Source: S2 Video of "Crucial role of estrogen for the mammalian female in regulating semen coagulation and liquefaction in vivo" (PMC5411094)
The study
The authors use female mice lacking estrogen receptor alpha (ESR1) in the epithelial cells of the reproductive tract (Wnt7aCre/+;Esr1f/f), mate them with fertile wild-type males, and compare the semen and sperm recovered from the uterus with those from control Esr1f/f littermates.

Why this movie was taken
It is the representative recording for the ESR1-deleted females; S1 Video is the control. About 8 h after overnight mating, semen was squeezed from the uterine horns, and 5 µL of fresh semen was put on a slide under a coverslip and filmed within 5 min of killing the female. The sperm come from a wild-type male; only the female is mutant. Single-panel bright-field view, 100x objective (1000x magnification), no fluorescent marker or stain mentioned. Caption speed 12 frames per second, 155 frames (about 13 s if that is also the recording rate, which is unsure). No printed clock or scale bar.

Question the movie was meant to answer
How do the sperm in semen recovered from these uteri move, if at all: immotile, non-progressive, slow progressive or rapid progressive?

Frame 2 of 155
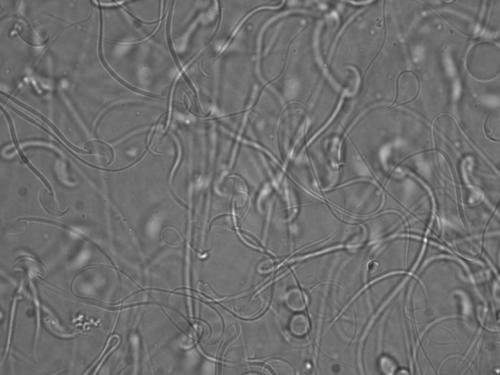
These are wild-type mouse sperm in semen that has spent hours in a uterus whose epithelium lacks ESR1. Each cell has a hooked head carrying the DNA and acrosome, a thick midpiece sheathed in mitochondria, and a long, thinner principal piece. In a working sperm, dynein motors slide the axoneme's microtubules using ATP, so bends travel toward the tail tip and push the cell forward; bicarbonate, calcium and cAMP signalling tune the beat. The surrounding fluid matters too. Rodent semen coagulates from seminal vesicle proteins, and proteases must loosen it before sperm can swim freely. Estrogen, acting through ESR1, governs much of what the uterine epithelium secretes, so this recording asks whether normal sperm can move in semen conditioned by a mutant epithelium.

Sperm are plentiful here, so semen did reach the uterus. Several hooked heads remain joined to their flagella, many tails cross one another, and rounded bodies and granular clumps lie among them. The rounded bodies are narrower than a sperm head is long, which is small for a leukocyte; they may be shed droplets or small cells such as erythrocytes. Many flagella arc gently, but some fold into hairpins or closed loops, which could reflect damage, osmotic stress or a bend caught mid-beat. A single frame cannot separate these, nor show whether any sperm is beating.

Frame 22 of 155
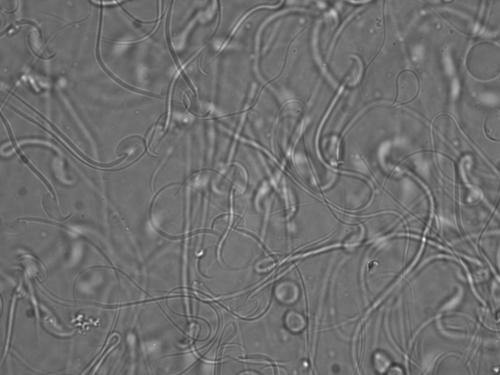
Some of these sperm are alive and beating, so their axonemes still have ATP and working dynein, but the beat carries them forward little or not at all. In the upper centre, one sperm swings its midpiece across and bends it into a deep curve over about 20 frames, while its hooked head gains about a third of its own length. A second sperm near the centre swings its midpiece to the opposite side with little head travel, and a nearby flagellum balloons from a shallow curve into a wide loop. The beats differ greatly in pace: at the lower left, a sperm with a stationary head sweeps its midpiece from side to side every 7 frames, about 1.7 times per second if the caption rate is true, and among the crossed tails at the right edge a midpiece shivers by a small amount every two or three frames. So rapid dynein cycling is still possible in this semen, and slow strokes are a property of particular cells or their surroundings.

Most neighbours hold their shape. The closed loop and hairpin persist, so those are not bends caught mid-beat; they are probably damaged or osmotically stressed tails. Failure to advance could reflect unliquefied, viscous semen, tangling, sticking to glass, or weakened beating; these frames cannot separate them. The round bodies only drift slightly.

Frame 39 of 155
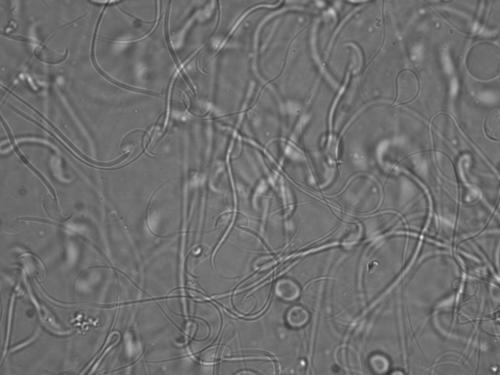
The active sperm keep bending and unbending, and the upper-centre cell now turns this into a small gain: its head moves forward by about 0.4 of its length in 17 frames, farther than before. Its deep midpiece curve opens; the midpiece first straightens and swings out, then kinks and sweeps back beneath the advancing head. That reversal suggests dynein activity alternating between opposite sides of the axoneme, not passive drift. A thin flagellum just beyond, possibly this cell's own principal piece, rounds from an open arc into a nearly closed loop by the end, as a bend would if it were passed down from the midpiece.

The central tail also reshapes, ending as a long S. Near the lower right, a midpiece becomes abruptly kinked and then straightens late in the interval, among crossed tails. The lower-left sperm keeps its quick, even beat, one cycle about every 7 frames, around a head that does not travel. Motility is therefore patchy: neighbouring midpieces, the closed loop and the hairpin hold still. The round bodies move only slightly, so flow is weak. A regular beat around a stationary head fits adhesion or tangling for that cell, while the upper-centre cell shows that the surrounding fluid does not stop all advance.

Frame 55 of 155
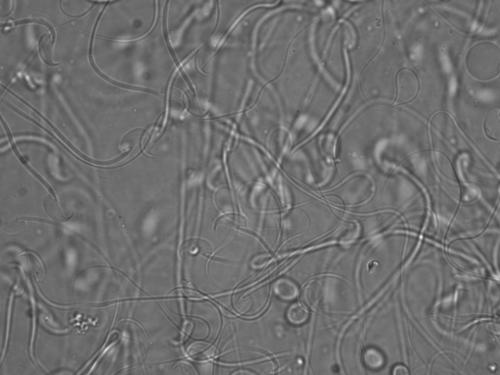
The upper-centre sperm now swims forward, slowly: its hooked head advances by about 0.8 of its length in 16 frames, near 5 µm/s if the head is 8 µm long and the caption rate is true. Its midpiece first curves deeply toward the central cluster, then straightens into a long diagonal behind the advancing head. The thin loop beyond it vanishes mid-swing, returns as a short arc and then expands into a teardrop. That timing strengthens the case that it is this cell's own principal piece, receiving the bend from the midpiece. ATP-driven bends can therefore produce thrust in this semen.

The lower-left sperm does the opposite. After six or seven even cycles its midpiece stops swinging at about frame 48 and stays held out in one position to the end of the interval, its head still stationary. A regular beater that stalls within one stroke has probably paused its dynein switching, although a snag on a neighbouring tail is possible. The central tail folds the distal part of its S back toward the opposite side, and an upper-left midpiece swings into focus as an arc behind its head. The closed loop and hairpin keep their shape. Advance, arrest and stillness lie side by side, so local conditions or the state of each cell matter as much as the fluid as a whole.

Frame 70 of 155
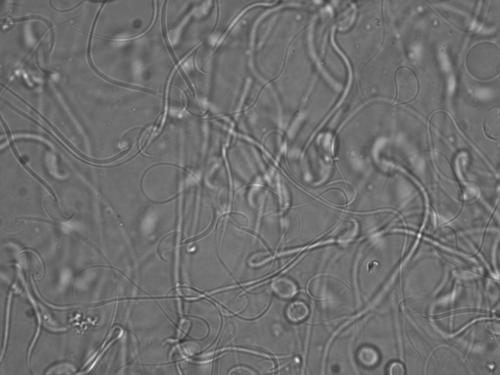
The upper-centre sperm keeps creeping forward, its head gaining about 0.6 of its length in 15 frames, roughly 4 µm/s if the head is 8 µm long. Its straight midpiece bends into an S behind the moving head. Its probable principal piece shrinks from a teardrop, opens, then re-forms as small coils, as if bends reach the thin tail but are distorted there. At the lower left, an out-of-focus body of head size, until now nearly still, also sets off, moving more than half a head length while the blurred bodies beside it stay put. It is probably a sperm swimming below or above the focal plane.

Other cells cycle without travelling. Near the lower right, one midpiece folded at the start sweeps up, arches out and folds back by the end. That is one cycle in about 14 frames, or 0.9 per second at the caption rate. The lower-left sperm that had stalled remains held in a gentle S throughout. A thin flagellum in the central group sweeps outward and curls into a wide loop, so fluid around it is not a rigid gel. Local tethering of some heads, by adhesion or coagulated strands, looks more likely than uniform stiffness, but weak thrust remains possible. The hairpin and most neighbours hold still.

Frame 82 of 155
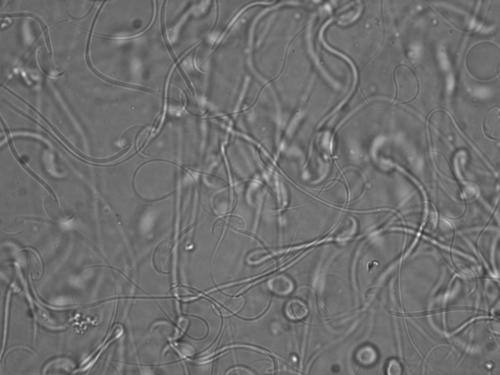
Sperm here combine travel, stalled strokes and slow cycling. The out-of-focus body at the lower left, probably a sperm head, moves farthest, more than a head length in 12 frames; it reaches a tail lying across its path and swings round. The upper-centre sperm slows as its head comes up against a crowded group of cells: the head gains only about a fifth of its length and turns. Its proximal S-bend deepens and sharpens just behind the head without switching sides, although the far part of its tail still sweeps out and back. Probably dynein keeps building curvature there while the blocked head cannot yield.

The lower-left sperm starts again after about 2 s: its midpiece bends farther and farther for several frames, then snaps back within about two. Near the lower right, the cycling midpiece sweeps up, arches out widely and folds again, one cycle in about 12 frames or one per second at the caption rate, close to its earlier pace. The large hooked sperm right of centre also moves. Its head and upper midpiece stay put while the farther flagellum shifts and leaves focus late, so motion out of the focal plane can hide activity in cells that look still. Slow, uneven beating could reflect impaired flagellar function, mechanical load or both. The hairpin remains fixed.

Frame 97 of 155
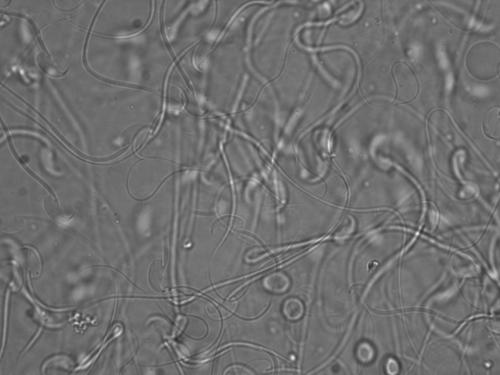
These sperm still bend with little progress, and the upper-centre cell shows how slow one stroke can be. Its midpiece bend deepens steadily through the whole interval, ending as a broad U-shaped fold behind a head that hardly shifts and lies against other cells. This bend has now grown in one direction for about 3 s at the caption rate. Probably dynein on one side keeps sliding while the switch to the opposing side is delayed, although a head held by its neighbours, or a viscous matrix, could also slow it.

The lower-left sperm repeats the same pattern faster: its midpiece sweeps slowly to one side, snaps back within two frames near frame 91, and begins again, about one cycle per second at the caption rate and slower than its early beat. Near the lower right, the other cycling midpiece sweeps up, stays broadly arched, then folds down late, one cycle in about 14 frames or 0.9 per second, much as before. The out-of-focus sperm creeps on by most of a head length around its turn. The large hooked sperm's distal flagellum straightens into focus early, then bends near its far end while its head stays fixed, which suggests that it is active. To the left of centre, a thin loop opens into a wave, so that flagellum can still bend freely. The hairpin remains rigid.

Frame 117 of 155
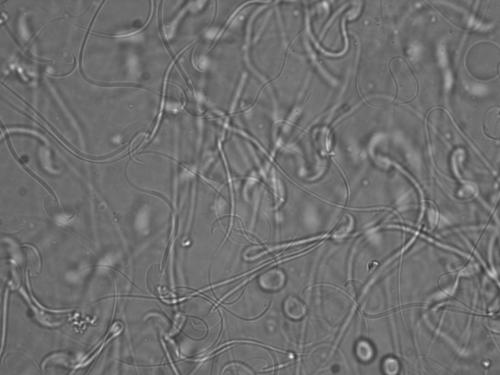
The upper-centre sperm finally reverses its bend, so its axoneme can still switch sides, but very slowly. The fold behind its head rounds into a broad loop while a shallow opposite bend appears next to the head; from about frame 109 that new bend deepens quickly, and the midpiece whips across into a U on the opposite side within about four frames. That fast phase took roughly 0.3 s at the caption rate, after more than 3 s of build-up in the other direction. Such a quick release argues against stiff fluid alone setting the slow pace. Delayed dynein switching is possible, perhaps from low ATP or altered calcium or cAMP signalling, though elastic recoil from a tether or from the cells holding its head could also snap the tail across. The head stays in place, so even this large stroke yields no progress.

The out-of-focus sperm does progress: it leaves its turn and travels more than a head length in 20 frames, about 6 µm/s if a head is 8 µm long, past blurred bodies that barely move. Near the lower right, the cycling midpiece rises, arches out and folds back in about 15 frames, roughly 0.8 per second. The lower-left sperm also keeps its pattern of slow bend and quick return, about once per second. Left of centre, a thin tail unrolls from a loop into a wave. The hairpin remains rigid.

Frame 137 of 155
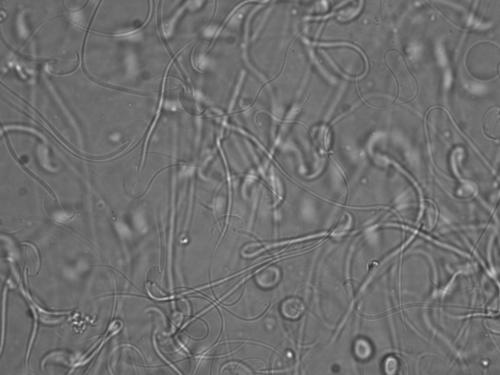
One sperm makes real headway here: the out-of-focus body at lower left, of head size, travels about 1.3 head lengths in 20 frames and curves round in a new direction while the blurred bodies beside it hardly shift. This continues a smooth, turning path and is too directed for flow, so it is most likely a sperm swimming slowly out of the focal plane, near 6 to 7 µm/s if a head is 8 µm long. Its tail is not visible, so a push by a hidden flagellum cannot be excluded.

Other cells repeat their flagellar cycle with little travel. Left of centre, a midpiece end with a curled tip uncurls and extends straight, while a thin tail beside it goes from wave to loop and back in about 13 frames, roughly 0.9 per second at the caption rate. The lower-left flagellum bends slowly and snaps back near frame 129, at about the same pace, and the lower-right midpiece arches and folds about once in 14 frames, so rhythmic dynein switching survives in some cells.

The upper-centre sperm is slow again after its whip-like reversal. Its deep U moves away from the head and widens into a loop over 20 frames, with a sharp counter-bend behind the head by the end: slow bend propagation in a cell still held in place.

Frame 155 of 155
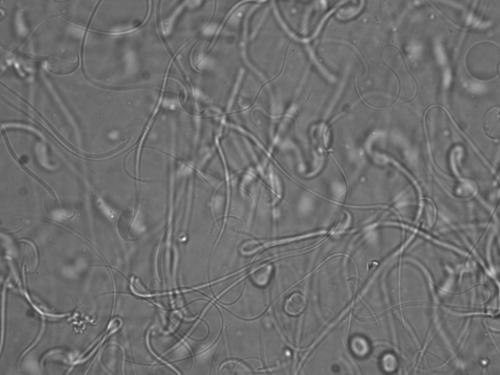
Sperm in this semen end the movie still beating mostly in place. The upper-centre sperm reverses again: its wide loop gives way within about six frames, and the midpiece then lies toward the opposite side. This repeats its slow build-up and quick release, so delayed switching, or recoil against a tether, recurs. The lower-left sperm shows the same slow-then-quick shape, snapping back near frame 144. The lower-right midpiece folds, sweeps up into an arch and starts down again, one cycle in about 18 frames (about 0.7 per second at the caption rate).

In the lower-left tangle a flagellum forms a narrow hairpin over about six frames, so some tight folds are active bends, although the long-lived central hairpin remains rigid. Beside it, a hooked head creeps forward by about half a head length, farther than nearby round bodies drift. That could be feeble swimming or a push from the moving flagellum. The out-of-focus sperm keeps moving too, but more slowly, by nearly a head length, and comes closer to focus as a long, narrow body.

Across the recording, beating without travel predominates, with many still cells, a few that creep or swim slowly, and no rapid swimmer. The movie alone cannot separate altered sperm signalling from damage, tethering or unliquefied semen.

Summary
Wild-type sperm, recovered about 8 h after mating from a uterus lacking epithelial ESR1, power their tails with ATP-driven dynein; forward swimming needs regular waves and fluid that lets the cell move. Here many tails stay still, while several beat from the start (caption rate throughout). The lower-left sperm beats evenly about 1.7 times per second until about 4 s, stalls for roughly 2 s, then resumes at about once per second with slow bends and quick returns. The lower-right midpiece cycles about 0.9 times per second, with intervals of 10 to 16 frames.

A few cells travel. The upper-centre head advances about 2.3 head lengths between frames 2 and 82, fastest between frames 39 and 70 (4 to 5 µm/s if a head is 8 µm long), then stops against other cells. There one bend grows for over 3 s, reverses in about 0.3 s near 9 s, and reverses again by about 12 s. An out-of-focus body, probably a sperm head, follows a curved path of more than five head lengths from frame 60 to the end, about 6 µm/s. Adhered debris does not move, and round bodies drift much less. The upper-right closed loop opens by the end; the central hairpin persists. Epithelial secretions could act on the sperm or on semen liquefaction; the movie does not show which.

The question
The moving sperm are predominantly non-progressive, alongside many immotile ones, with a small slow-progressive minority. Frames 97 to 155 show large reversals in the upper-centre cell that gain no ground, and the lower-left cell beats around a fixed head throughout. The upper-centre head before frame 82 and the out-of-focus body after frame 60 are slow movers close to the 5 µm/s often used as the lower limit for progression in human semen analysis. No rapid progressive sperm appears. In the control movie, more tails move and they move faster: about three times as much of the field changes from one frame to the next, one tail beats about 2.4 times per second, and one sperm swims about 13 µm/s, although immotile cells are present there too. The answer is clear for this field but only partial for the sample: it is one crowded view, focus hides some cells, and the frame rate and scale are uncertain. One movie per group cannot establish how large the difference is, nor its cause.

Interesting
1. Two sperm bend slowly and return quickly: the upper-centre cell over more than 3 s, and the lower-left cell about once per second after its pause. The lower-left cell beat evenly and faster beforehand, so the same axoneme changed its rhythm. Delayed dynein switching is possible, but so is recoil from a tether. I am confident of the timing, not the cause. High-speed filming after dilution, with ATP, calcium and cAMP measurements, would test this.

2. The central hairpin folds about three head lengths behind its apparent head, near where the midpiece should meet the principal piece. In other mouse sperm, swelling from failed volume regulation coils or angulates tails (PMC6066314). Sharply folded tails also occur in the control movie, so the fold need not come from the mutant uterus. I am moderately sure of the site, unsure of the cause. Measuring uterine fluid osmolality, counting folds in both groups, and releasing swelling with mild detergent would test it.

3. One round body drifts farther than its neighbour and is no longer round by frame 155, where it meets crossing flagella; the round bodies also shake as nearby tails beat. It is about 6 µm across, small for a leukocyte, so a soft small cell or droplet pressed by tails is more likely. I am confident of the change, unsure of its identity. Leukocyte and erythrocyte markers would distinguish these.

